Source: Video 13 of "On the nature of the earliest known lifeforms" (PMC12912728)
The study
The authors turned a Gram-positive bacterium, Exiguobacterium strain Molly, into wall-less protoplasts (called EM-P), grew them in half-strength tryptic soy broth with 7% Dead Sea salt at 30 °C, and compared their shapes and life cycle with Archaean microfossils.

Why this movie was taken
It is one of three movies (13 to 15) following live EM-P cells that the authors call "strings of daughter cells": round cells linked in filaments. It is a single grey-scale panel with no fluorescent marker; it looks like phase contrast, the method named for similar EM-P images in the paper, but the caption does not state it. No comparison treatment is mentioned. The frame interval, total duration and culture age are not given and no clock is printed; the file has 335 frames, of which about 67 are distinct. The caption gives the scale bar as "5mm", almost certainly meant as 5 µm. The frames carry no labels, so individual structures are not identified.

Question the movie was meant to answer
How do the strings, and the round cells in them, behave over time in liquid culture?

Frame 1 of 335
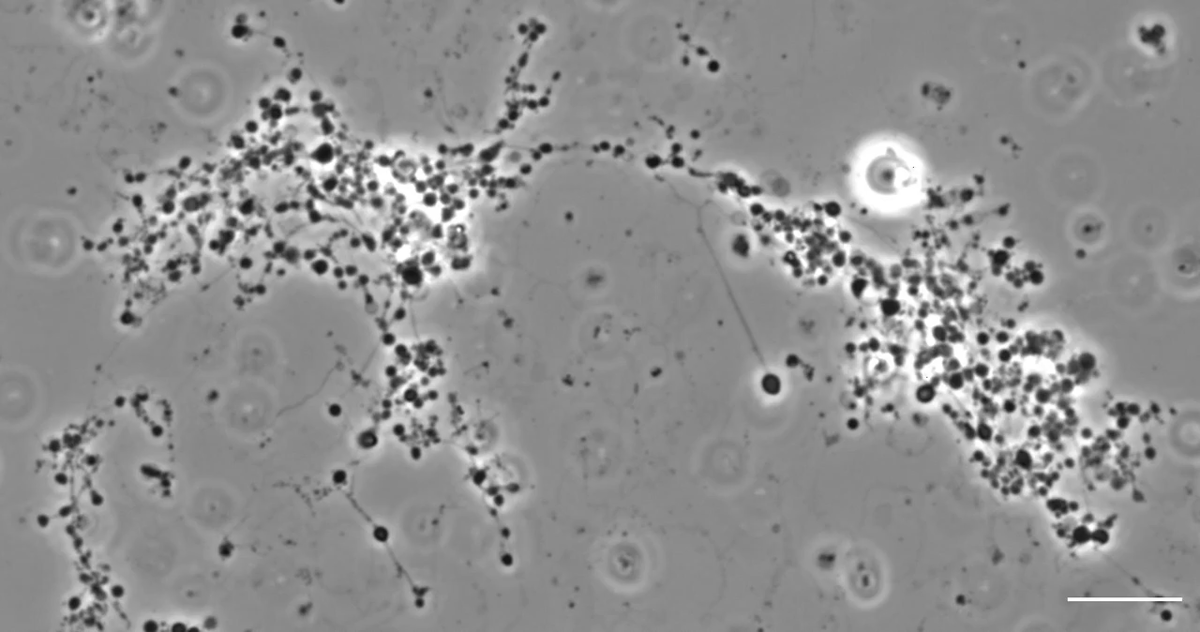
These are Exiguobacterium protoplasts, bacteria that have lost the peptidoglycan wall and are bounded mainly by a flexible membrane. Without a wall, turgor is not contained, so the salty medium probably helps keep them from bursting, and membrane mechanics largely set their shape. In other wall-less bacteria (L-forms), membrane made in excess of volume lets cells extend tubes, bead and split without the usual division machinery [PMC4244569], and in Listeria L-forms grown in liquid the daughters stay linked for a time in strings [PMC5123018]. A similar process could have made these strings, but this frame cannot show how they formed. The movie asks whether the links hold, and whether the round cells grow, divide, separate or merely move.

The population is already deep into the string stage. Hundreds of round cells, mostly about 0.3–0.8 µm if the bar is 5 µm, form two crowded, branching masses joined by a slender beaded string. Most cells are phase-dark, suggesting they retain dense cytoplasm; paler ones may have lost contents or lie out of focus. Their unequal sizes suggest that cytoplasm is not partitioned evenly. Between the masses, one large cell hangs on a smooth thread about 7 µm long, probably a membrane tether, while neighbouring filaments carry closely spaced beads. Whether the threads contain continuous cytoplasm cannot be determined here.

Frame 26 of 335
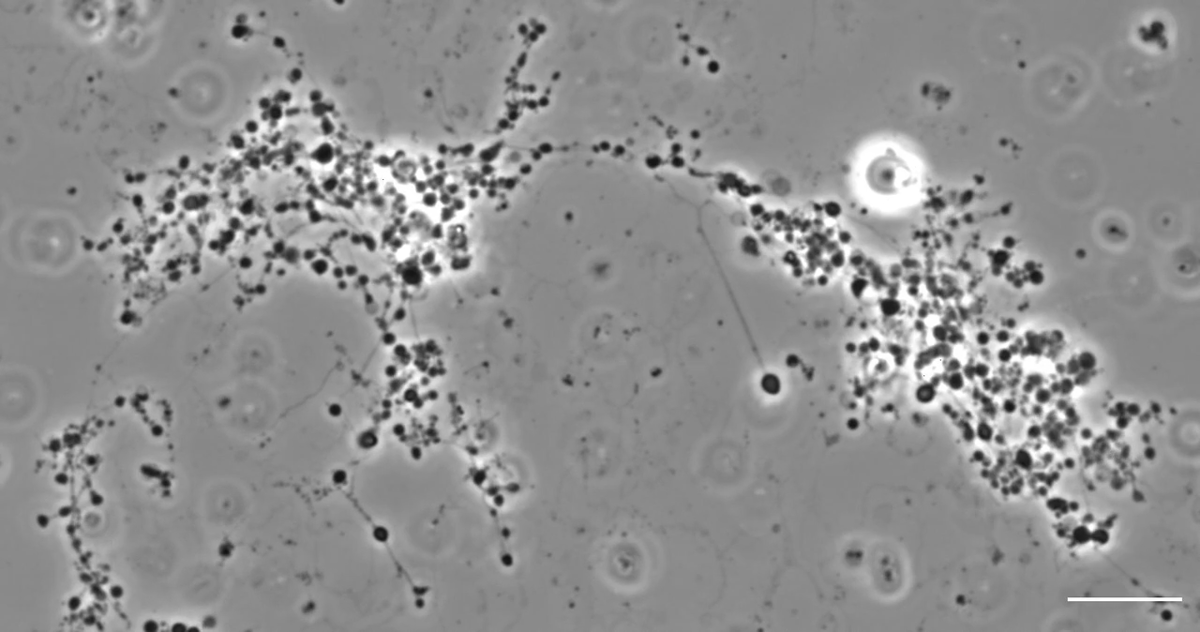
The strings hold together as one network while unattached cells drift past, so the links are bearing at least gentle movement of the medium. Both masses, the beaded bridge between them and the large cell on its long thread keep their positions. The thread neither shortens nor beads, and no round cell visibly divides, swells or breaks away. The network probably rests on or sticks to the glass, because loose cells in the same medium do move.

Several out-of-focus bodies, including a cell beyond the upper edge of the right-hand mass and a small group below that mass, shift about 1 µm in broadly the same direction. The group is a leading body that already shows more than one dark spot, and a separate darker body trailing it. A dark body beside the neck of the right-hand mass, near the end of the bridge, moves more slowly, about 0.4 µm, toward the mass. The shared direction fits a weak current better than swimming or purely random Brownian motion, though some other blurred cells stay put, perhaps because they are attached or lie in slower fluid. With no known frame interval, the lack of growth may only mean that little time has passed.

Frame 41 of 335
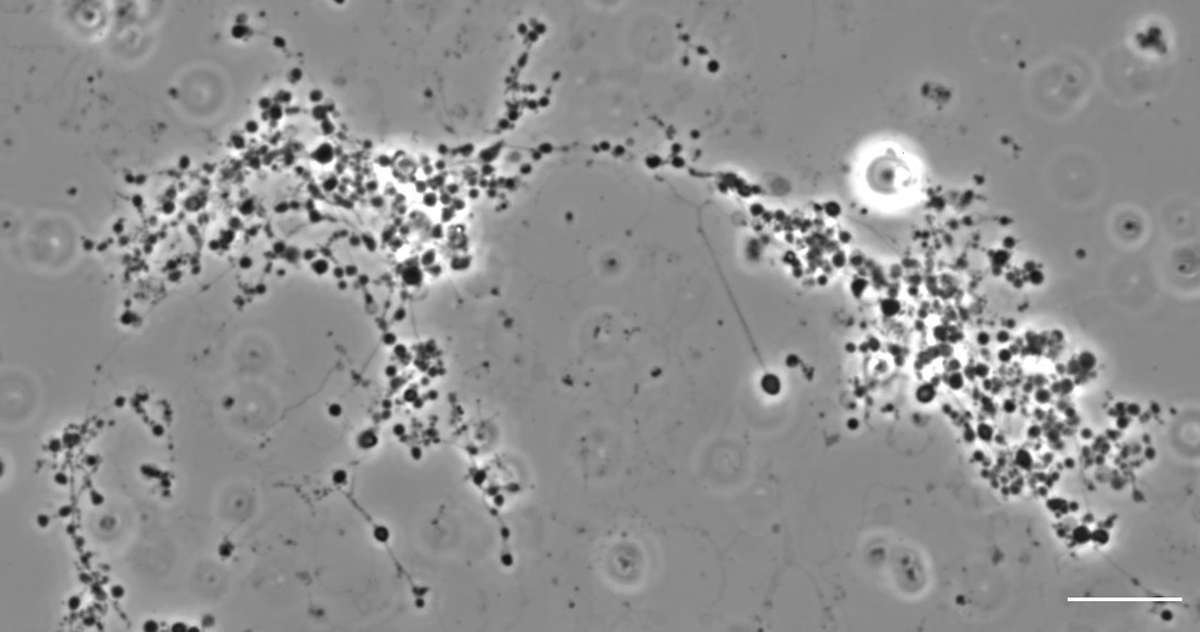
The linked cells still behave as one anchored network, with no resolvable growth, division or breakage. The beaded bridge keeps its spacing, and the large cell stays at the same distance on its unbeaded thread. If the thread is membrane, it is stable on this timescale rather than retracting or pinching into daughters. The paired dark cells at the lower tip of the right-hand mass also remain joined, so their contact cannot be read as division in progress.

The unattached cells continue drifting the same way: the group below the right-hand mass moves about 1 µm, keeping its spacing, and the blurred cell beyond that mass about 0.7 µm. Continued shared motion strengthens the case for slow flow over swimming. The loose outer lobe of the mass seems to change because another out-of-focus body drifts about 1 µm across it; the lobe's own cells keep their arrangement. That body was already blurred against the lobe, so it is probably passing at another depth, though release from the lobe before filming began cannot be excluded.

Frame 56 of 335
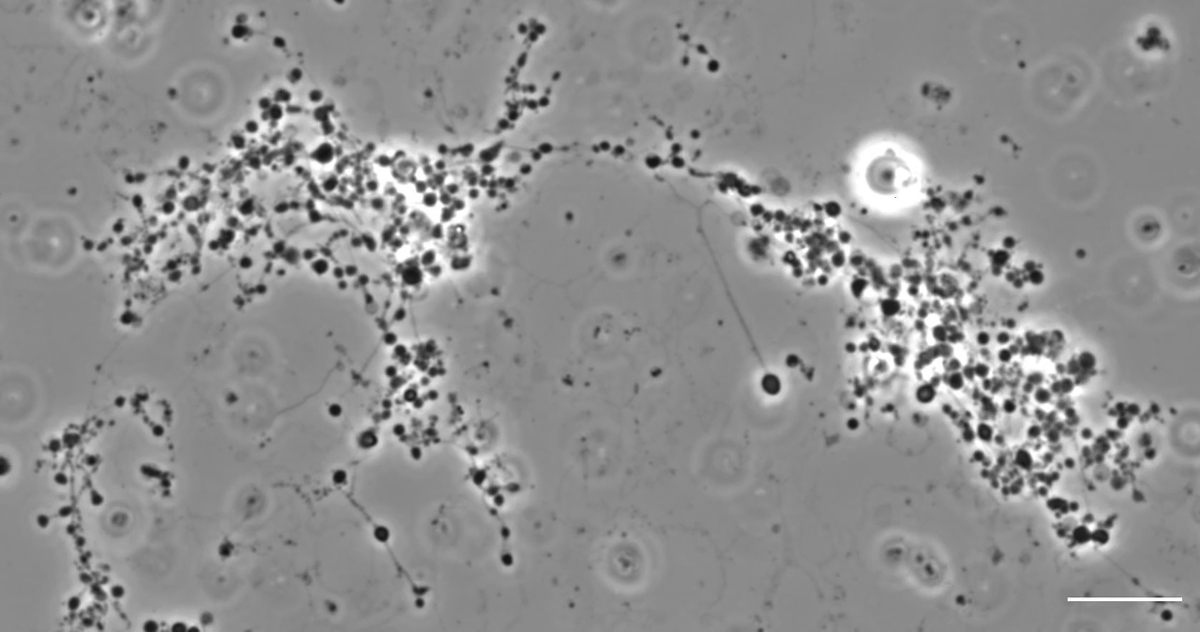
The anchored strings still show no visible growth, division or separation; only the unattached cells travel. The beaded bridge keeps its cells in the same order and spacing, the large cell stays at the end of its full-length thread, and the joined pair at the tip of the right-hand mass has neither parted nor merged. The links therefore appear mechanically stable over this interval, though cytoplasm could still pass along them unseen.

Loose cells on both sides of the network continue the same way but at unequal rates: the blurred cell beyond the right-hand mass and the group below that mass advance about 0.7–0.9 µm, while a cell in the open medium between the masses covers about 0.4 µm. This probably reflects depth, because liquid flows more slowly near glass. Two other loose bodies now overlap the right-hand mass. One is moving out over its outer lobe; the other, slower and beside the neck, has reached the inner edge and overlaps a small cell there. Overlap in a flat image does not show that either touches the strings. Blurred cells that do not move are probably stuck to a surface, or held by threads too fine to resolve.

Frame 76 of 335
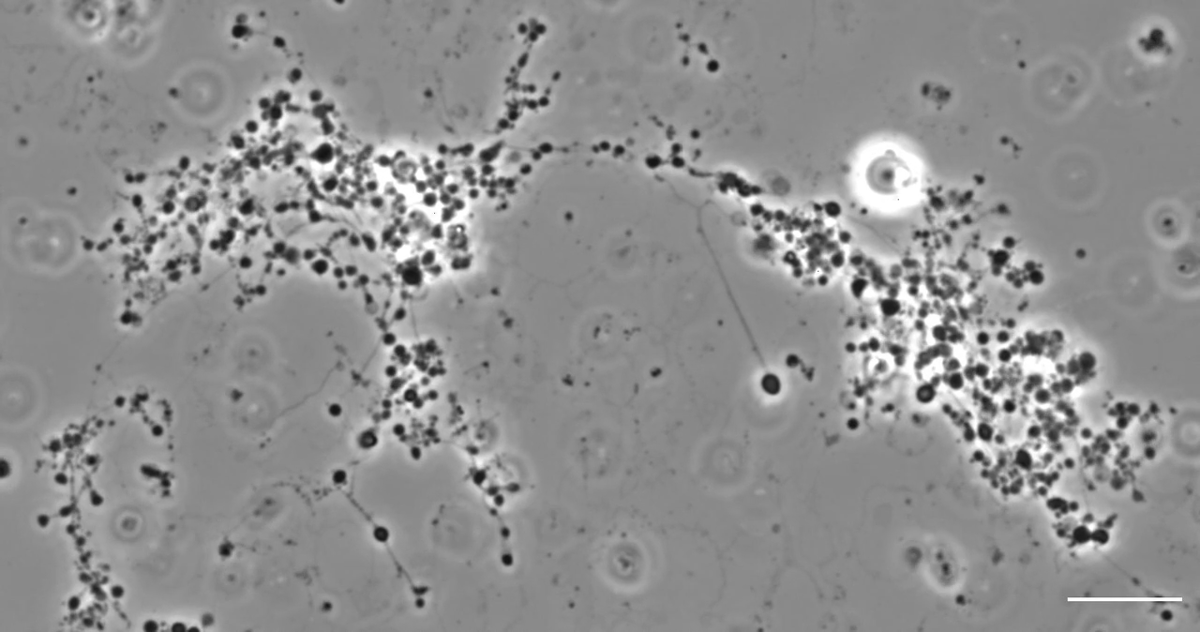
The string network still behaves as a fixed, linked colony: no round cell visibly grows, splits, fuses or detaches, and the bridge and the large cell's thread keep their length and form. The joined dark cells at the lower tip of the right-hand mass also keep their narrow contact. In the outer lobe beside them, the visible change is a blurred body sliding outward by about half a micrometre past the lobe's stationary cells, so the string itself is not being remodelled.

The unattached cells drift on in the same direction, by about 0.8–0.9 µm for the blurred cell beyond that mass and for the group below it. The outline of the leading body changes as it travels. It is probably a small linked cluster, tumbling slowly or shifting in depth in flow that is faster farther from the glass; the change in outline is not evidence of division. At the inner edge of the mass, the slower loose body grows more diffuse as it overlaps the edge cells, which fits a change in depth at least as well as contact.

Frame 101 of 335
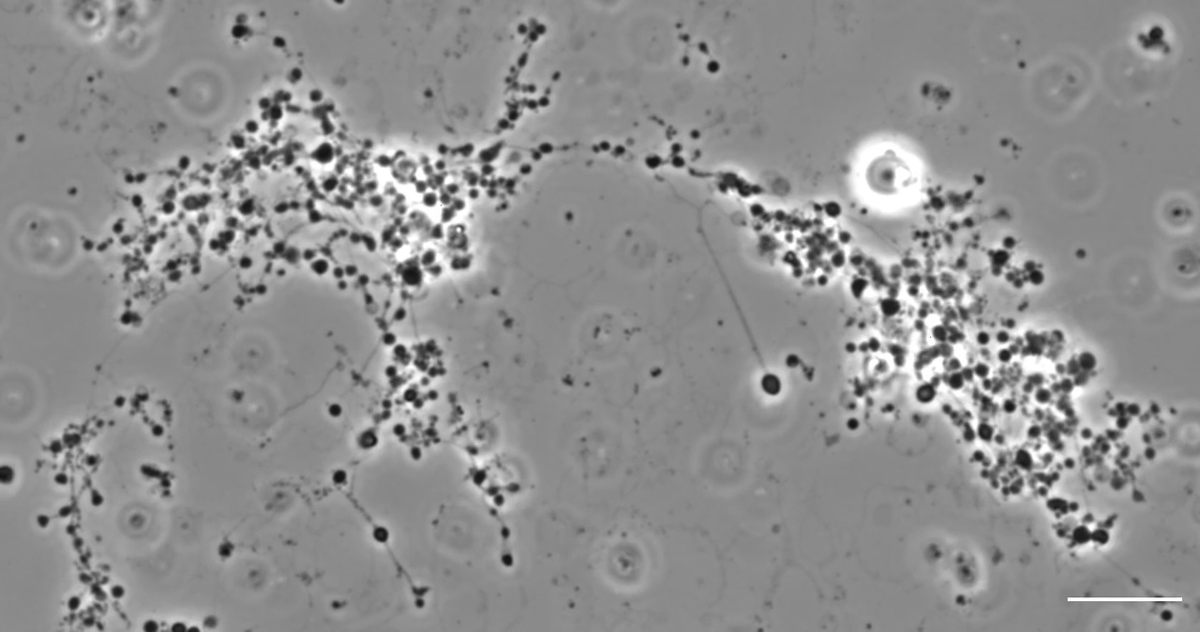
The string network remains anchored and unchanged in form, so over this interval it again behaves as a stable chain of cells rather than one actively shedding daughters. The bridge keeps its bead order, the large cell's thread neither shortens nor beads, and the two dark cells at the lower tip of the right-hand mass stay joined. The cells in the short strings along that mass's upper edge shift or blur slightly, probably through thermal jostling of flexible links.

Loose cells keep drifting in broadly the same direction: the cluster below that mass moves about 0.9 µm and the blurred cell beyond the mass about 0.7 µm. The cluster's members change outline again, but gradually and while travelling together, which supports tumbling over division. A dark cell that has entered at the far left moves only about 0.3 µm on a somewhat different heading, perhaps reflecting Brownian motion or a loose tether alongside the flow.

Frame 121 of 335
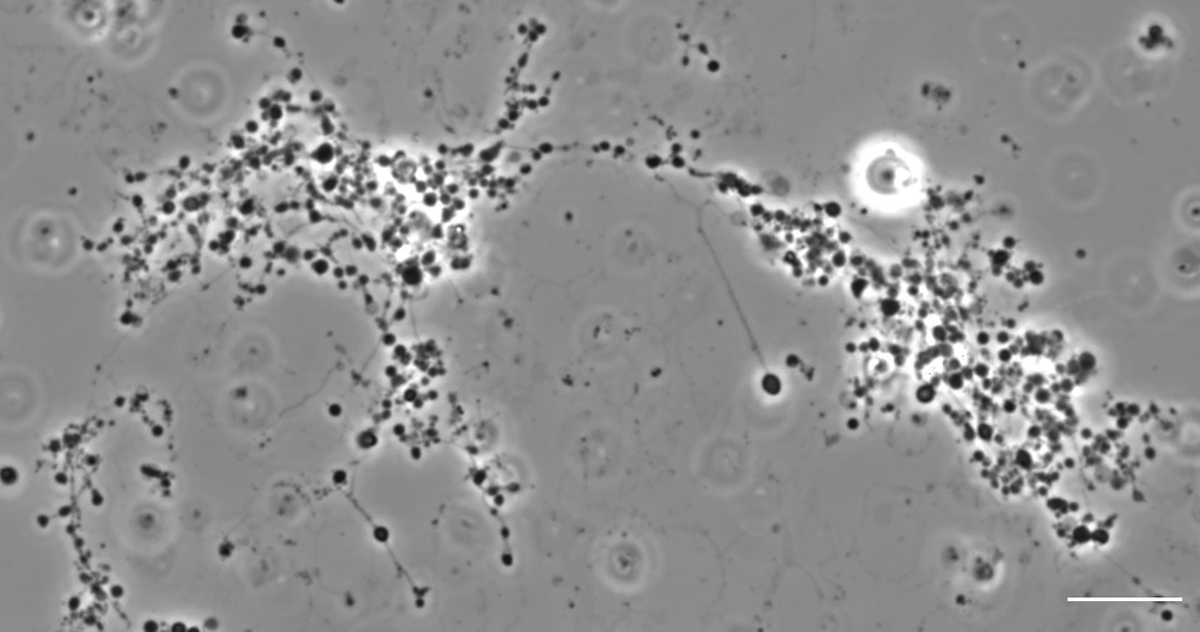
The strings remain a fixed network with no resolvable growth, division or shedding. Bead order along the bridge, the length of the large cell's thread and the narrow contact between the joined cells at the right-hand mass's lower tip are all preserved. The links are thus holding without active remodelling, although with an unknown frame interval this cannot show whether the cells are dormant or just growing slowly.

Unattached cells keep being carried the same way: the blurred cell beyond the right-hand mass advances about 0.8 µm and is now leaving the field, and the cluster below that mass moves about 0.9 µm. A blurred cell beside the far-left string covers roughly 0.5 µm, while the dark cell at the far left hardly moves and is probably slowed by the glass or a fine tether. As the cluster moves, a sharper dark cell just beneath it stays put, so that cell is not a member; some of the outline change I put down to tumbling may instead come from passing stationary bodies.

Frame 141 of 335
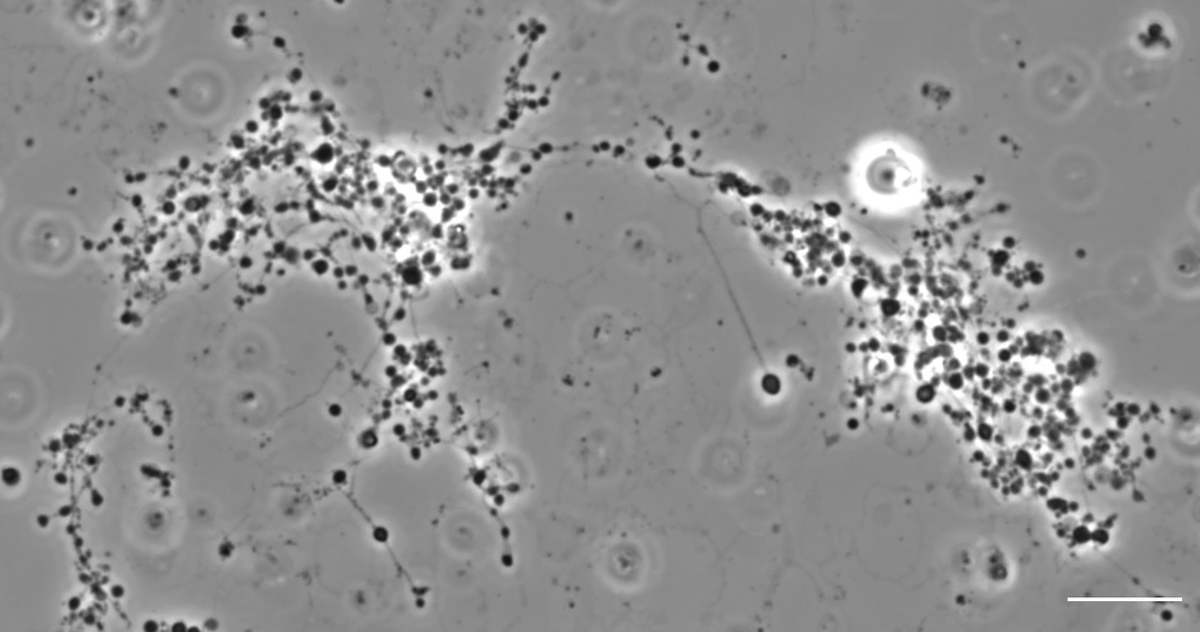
The colony remains a linked, anchored network, with no visible growth, division, fusion or shedding. The bridge keeps its bead order, the large cell's thread its length, and the joined cells at the right-hand mass's lower tip their narrow contact. The links are flexible, though: a short string along that mass's upper edge shifts so that its blurred end cell becomes sharp, probably by swaying into focus under thermal motion or slow flow. A round cell low in the central branch looks paler in the middle without changing size, more likely a small change in depth than lost cytoplasm.

Unattached cells keep drifting the same way. The blurred cell beyond the mass has left the field; the cluster below the mass advances about 0.5–0.7 µm, while the dark cell at the far left moves barely 0.1 µm. The cluster has now passed the stationary cell beneath it, yet its bodies still change their relative alignment, so slow tumbling does contribute to its changing outline.

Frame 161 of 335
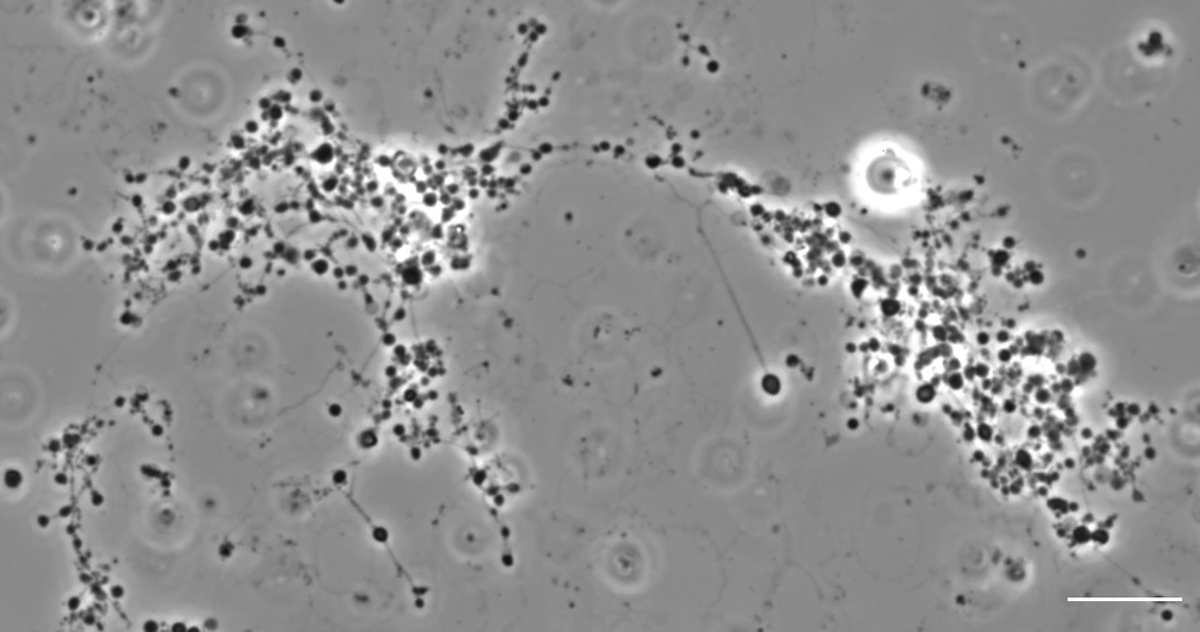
The string colony again holds its links without visible growth, division or shedding, so the round cells behave as stably joined units over this interval. The bridge keeps its bead order, the large cell's thread neither shortens nor beads, and the joined cells at the right-hand mass's lower tip keep their narrow contact. The pale-centred cell low in the central branch keeps its size and appearance, giving no sign of progressive loss of contents.

Passive transport still explains most of the movement. The loose body at the inner edge of the right-hand mass moves on about 0.4 µm, until it is hard to tell from the mass, while the edge cells it overlapped reappear in place. It has therefore moved across them without displacing them, more like a body at another depth than one joining the string. The cluster below that mass advances about 0.7 µm as its bodies realign, probably tumbling. The blurred cell beside the far-left string moves about 0.5 µm and the dark cell at the far left about 0.1 µm. A small faint body in open medium near that string sharpens as it drifts, so it more likely came into focus than budded off.

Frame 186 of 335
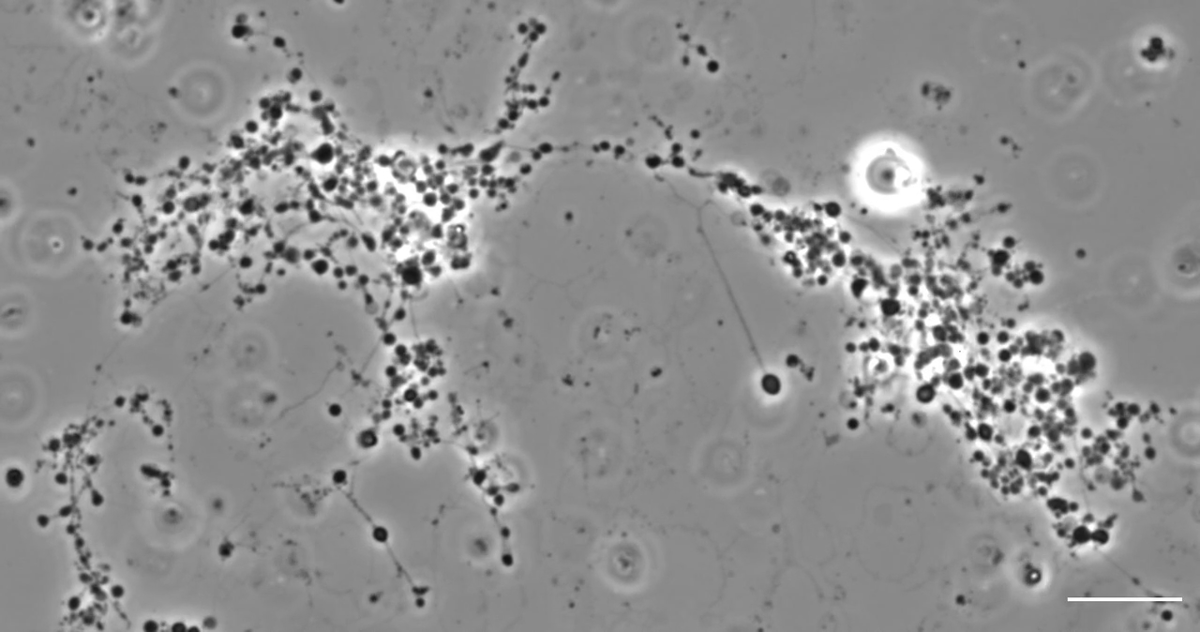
The string colony stays linked and shows no visible growth, division or shedding, so its cells still look like stable units. The bridge keeps its bead order, the large cell's thread its length, and the joined cells at the right-hand mass's lower tip their narrow contact. A small, isolated cell group above that mass moves only about 0.25 µm while its lobes become more distinct, probably by pivoting or shifting in depth, since no new cell separates.

Flow still carries loose cells. The leading body below that mass advances about 0.8 µm, and one of its cells gains a bright centre within a dark rim, probably an effect of depth rather than lost contents. The paler trailing body moves only about 0.4 µm and falls behind, while a darker cell beside it stays put. The widening gap therefore comes from unequal drift past a stationary cell, not from division. Blurred bodies entering at the far left suggest that the current continually brings in loose cells.

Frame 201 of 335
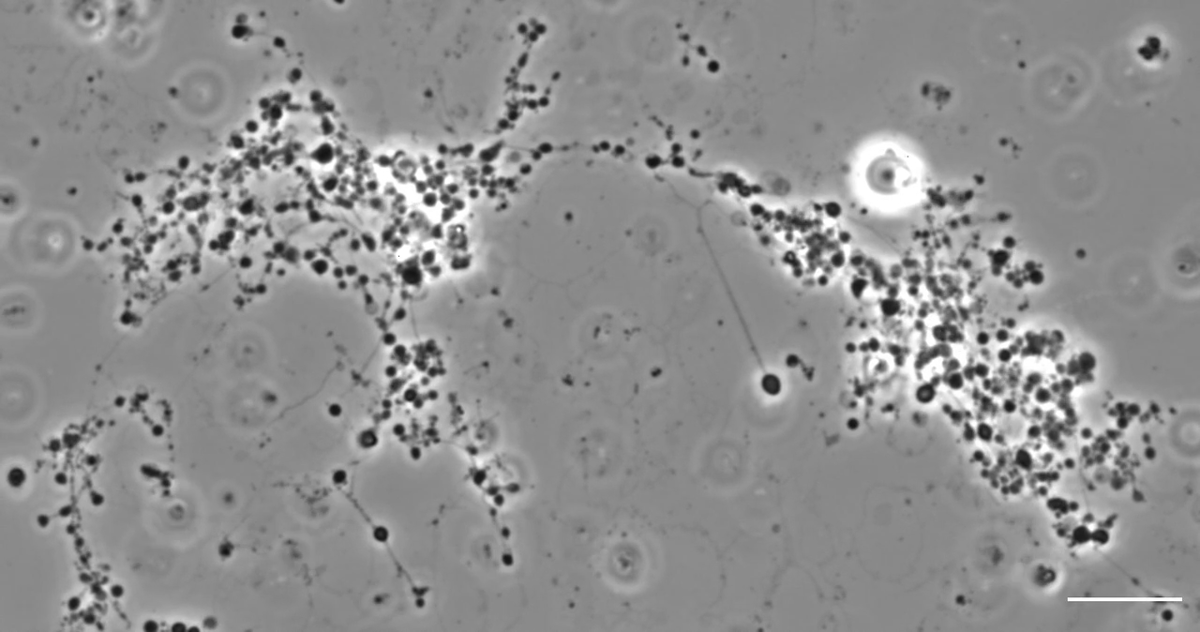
The drifting cells lend further support to passive transport, while the strings stay linked with no visible growth, division or shedding. The leading body below the right-hand mass advances another 0.6 µm or so, and its bright centre largely fades as its outline becomes irregular. A reversal this quick fits a cell or small cluster tilting or changing depth, and argues against the bright centre having been a growing vacuole or lost cytoplasm. At the far left, a small loose cell crosses in front of a stationary, bright-centred blurred cell, so the apparent change inside that cell is only overlap.

The blurred cell beside the far-left string moves only about 0.3 µm, and its dark neighbour barely moves. The loose body that reached the inner edge of the right-hand mass keeps going, about 0.6 µm farther among the neck cells, which hold their places; it shows no sign of being held there. The isolated group above the right-hand mass pivots slightly, its lobes still together, so their earlier separation in outline was not a step toward division. The bridge, the large cell's thread and the joined cells at the mass's lower tip are unchanged, showing that these connections persist while unattached cells travel past.

